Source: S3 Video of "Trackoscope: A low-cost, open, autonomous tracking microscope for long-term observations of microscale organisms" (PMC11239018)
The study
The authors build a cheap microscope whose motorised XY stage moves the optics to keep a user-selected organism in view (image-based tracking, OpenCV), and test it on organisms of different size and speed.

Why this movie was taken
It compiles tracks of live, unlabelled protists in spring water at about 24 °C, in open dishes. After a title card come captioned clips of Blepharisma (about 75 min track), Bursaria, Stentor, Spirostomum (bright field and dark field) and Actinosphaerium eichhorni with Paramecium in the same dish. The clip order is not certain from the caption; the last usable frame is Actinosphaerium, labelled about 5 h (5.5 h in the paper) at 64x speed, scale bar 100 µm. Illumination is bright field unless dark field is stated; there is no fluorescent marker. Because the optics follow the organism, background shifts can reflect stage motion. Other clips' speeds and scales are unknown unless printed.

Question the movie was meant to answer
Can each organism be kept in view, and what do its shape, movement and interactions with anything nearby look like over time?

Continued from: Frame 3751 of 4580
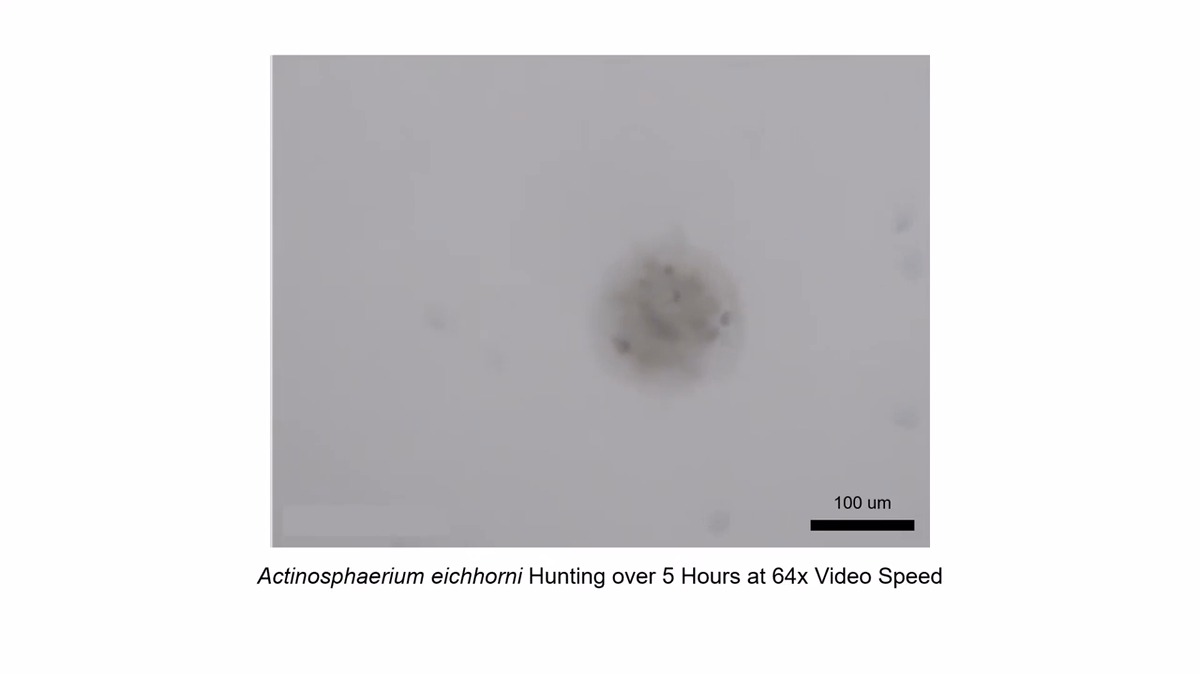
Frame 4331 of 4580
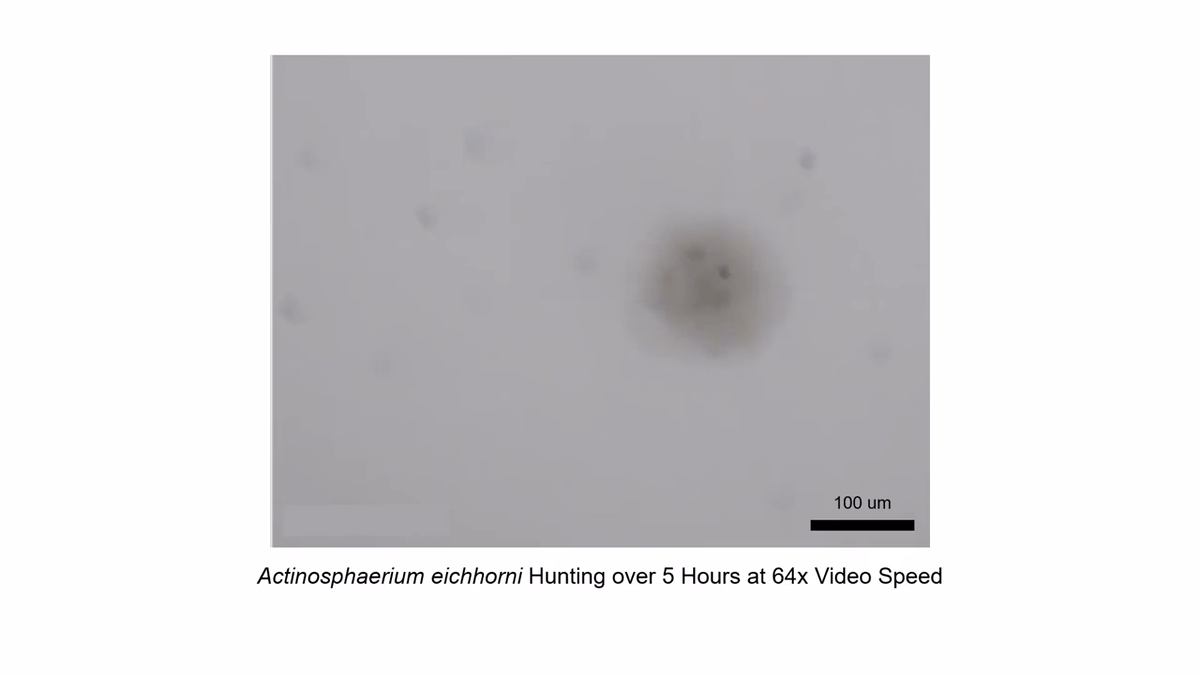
The *Actinosphaerium* goes on collecting small particles, but not every one that comes near is kept. Two approach together from the same side. One moves inward from about 110 to 55 µm from the centre over some 17 minutes and settles at the edge of the dark core. Its companion comes within a few micrometres of the rim, hangs there for several minutes, then recedes to more than 110 µm. Probably axopodia held the first firmly and lost or released the second; passing at another depth could also explain the second.

Later a sharp dark speck appears near the rim and moves inward, from about 70 to roughly 20 µm from the centre in some 20 minutes, slowing as it goes while the nearby inclusions keep their places. This fits a food vacuole carried into the endoplasm. Debris sliding across the cell's face remains possible, since its entry from outside is not seen.

Free debris also drifts past the cell, probably by several hundred micrometres over the interval. Slow rolling on axopodia as they shorten and lengthen could drive this, but a weak current would look similar. The cell stays round, about 137-144 µm across, with a blurred rim. No *Paramecium* capture is visible.

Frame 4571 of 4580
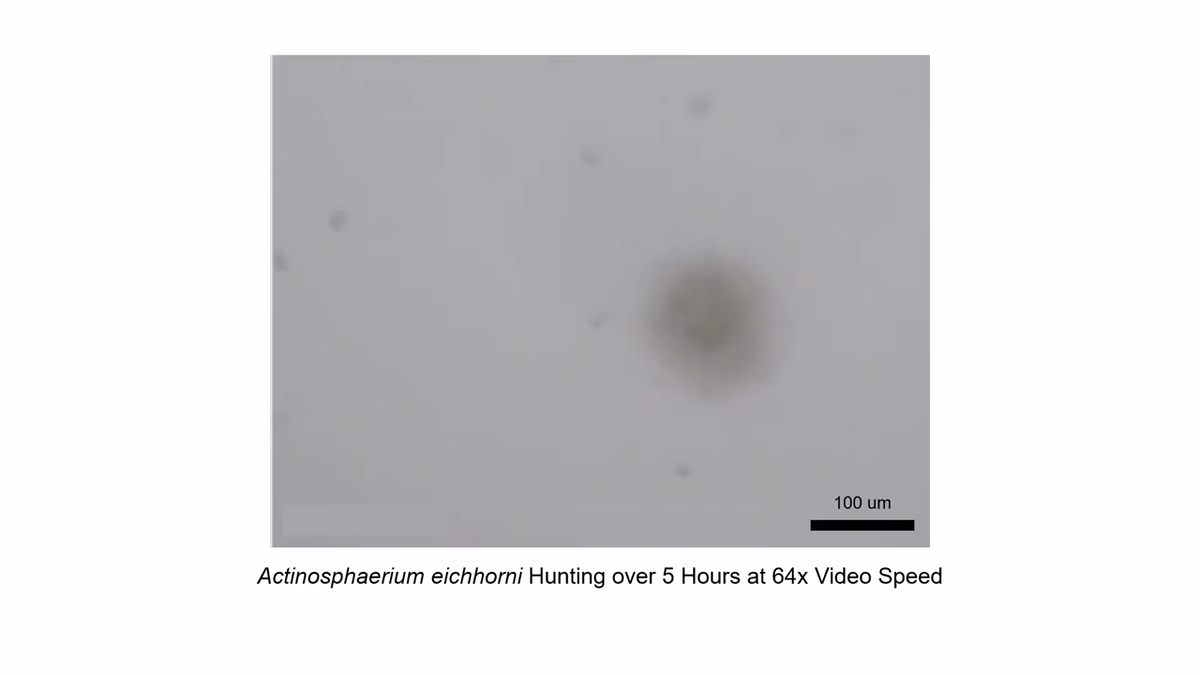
The *Actinosphaerium* puts out lobes as another particle enters, then rounds up again, with no *Paramecium* visible. About a quarter of the way through, a faint particle lies beside the cell; over the next few minutes a blunt lobe extends on that side and meets it, while angular shoulders break the outline elsewhere. The lobes persist for about ten minutes, then mostly subside. In other work, heliozoans engulf prey with pseudopods, so this is probably a feeding lobe. Swollen contractile vacuoles, or an uneven surface coming into focus, would look similar.

While the lobes are present, a dark speck comes in from another side, moving from about 120 to 54 µm from the centre in some 12 minutes and crossing the cell's 70 µm edge. This repeats the inward transport seen before, so axopodial capture is likely, though depth is unresolved. Later a different particle near the rim recedes about 40 µm, so it was not held.

The inclusions finally blur with the whole cell, probably through a depth change, so their fading is not digestion. The cell ends intact, about 135-140 µm across.

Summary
These single cells use two feeding and movement systems: the ciliates swim and steer with beating cilia, while the heliozoan *Actinosphaerium* hunts, as known from other work, with microtubule-stiffened axopodia.

*Blepharisma* looped around debris, then divided while swimming. Scaling its 78-minute clip evenly over frames, a possible waist appeared at roughly 24 min and became a thread-like bridge by about 65 min. The daughters folded and reopened repeatedly, and by about 77 min had separated. *Bursaria* cruised and pitched in depth, crossed a bar in the dish, and left view between 674 and 683 s. *Stentor* changed from a swimming cone into a trumpet about 350 µm long, anchored by its tail among debris, contracted to a ball, re-extended and pivoted (frames 1785-2051).

*Spirostomum* swam outward to about 110 s, looped locally to about 540 s, then made long runs. In dark field, cells met, crossed and parted over 452 s. *Actinosphaerium* stayed about 140 µm across for nearly 5 h while about seven small particles moved into it, with rim bulges or lobes during some of these.

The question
The movie answers this largely. *Blepharisma* (frames 25-1113) and *Actinosphaerium* (2591-4577) stayed in view long enough to follow a whole division and hours of slow feeding. *Stentor* briefly left view but was recovered. *Bursaria* was lost by frame 1769, probably because the stage moved the wrong way, and its clip ends near 690 s although its caption promises 19 minutes. *Spirostomum* paths were recorded (2057-2376), but identity is uncertain among neighbours.

Shape is shown well at low detail: furrowing (941), folding (971), separation (1113), contraction and extension (2033-2041). Movement is clear where debris or the stage track gives a reference. Interactions are clearest for *Actinosphaerium*, whose particle uptake supports the "Hunting" caption, though no *Paramecium* capture was recognised. *Spirostomum* cells cross in the image, but contact is unproven.

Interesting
1. *Blepharisma* daughters jackknife at their bridge, straighten, swim as a chain and finally part after another sharp fold (frames 941-1113). Opposing ciliary thrust may buckle and fatigue the bridge. I am confident of the folding and the separation, unsure of their causal link. Finer time sampling, particle velocimetry around each daughter, and slowing the cilia with viscous medium would test it.

2. *Actinosphaerium* draws in particles of about 10-15 µm from several directions, typically taking 12-25 minutes to carry each from outside or near the rim toward the core, while another nearby particle drifted away (2593-4513). I am fairly confident of capture, less of full engulfment because depth is unresolved. Beads and living prey of the same size, with high-resolution imaging and a microtubule-depolymerising drug, would show whether axopodia do the work and select food.

3. *Spirostomum* alternates local looping, near 50 µm/s, with smooth runs at 150-170 µm/s (2057-2376). It could be switching between searching a patch and relocating. I am moderately sure of the change, less so that one cell was tracked throughout. Repeated tracks of isolated cells with and without bacterial patches, recording ciliary reversals, would test this.

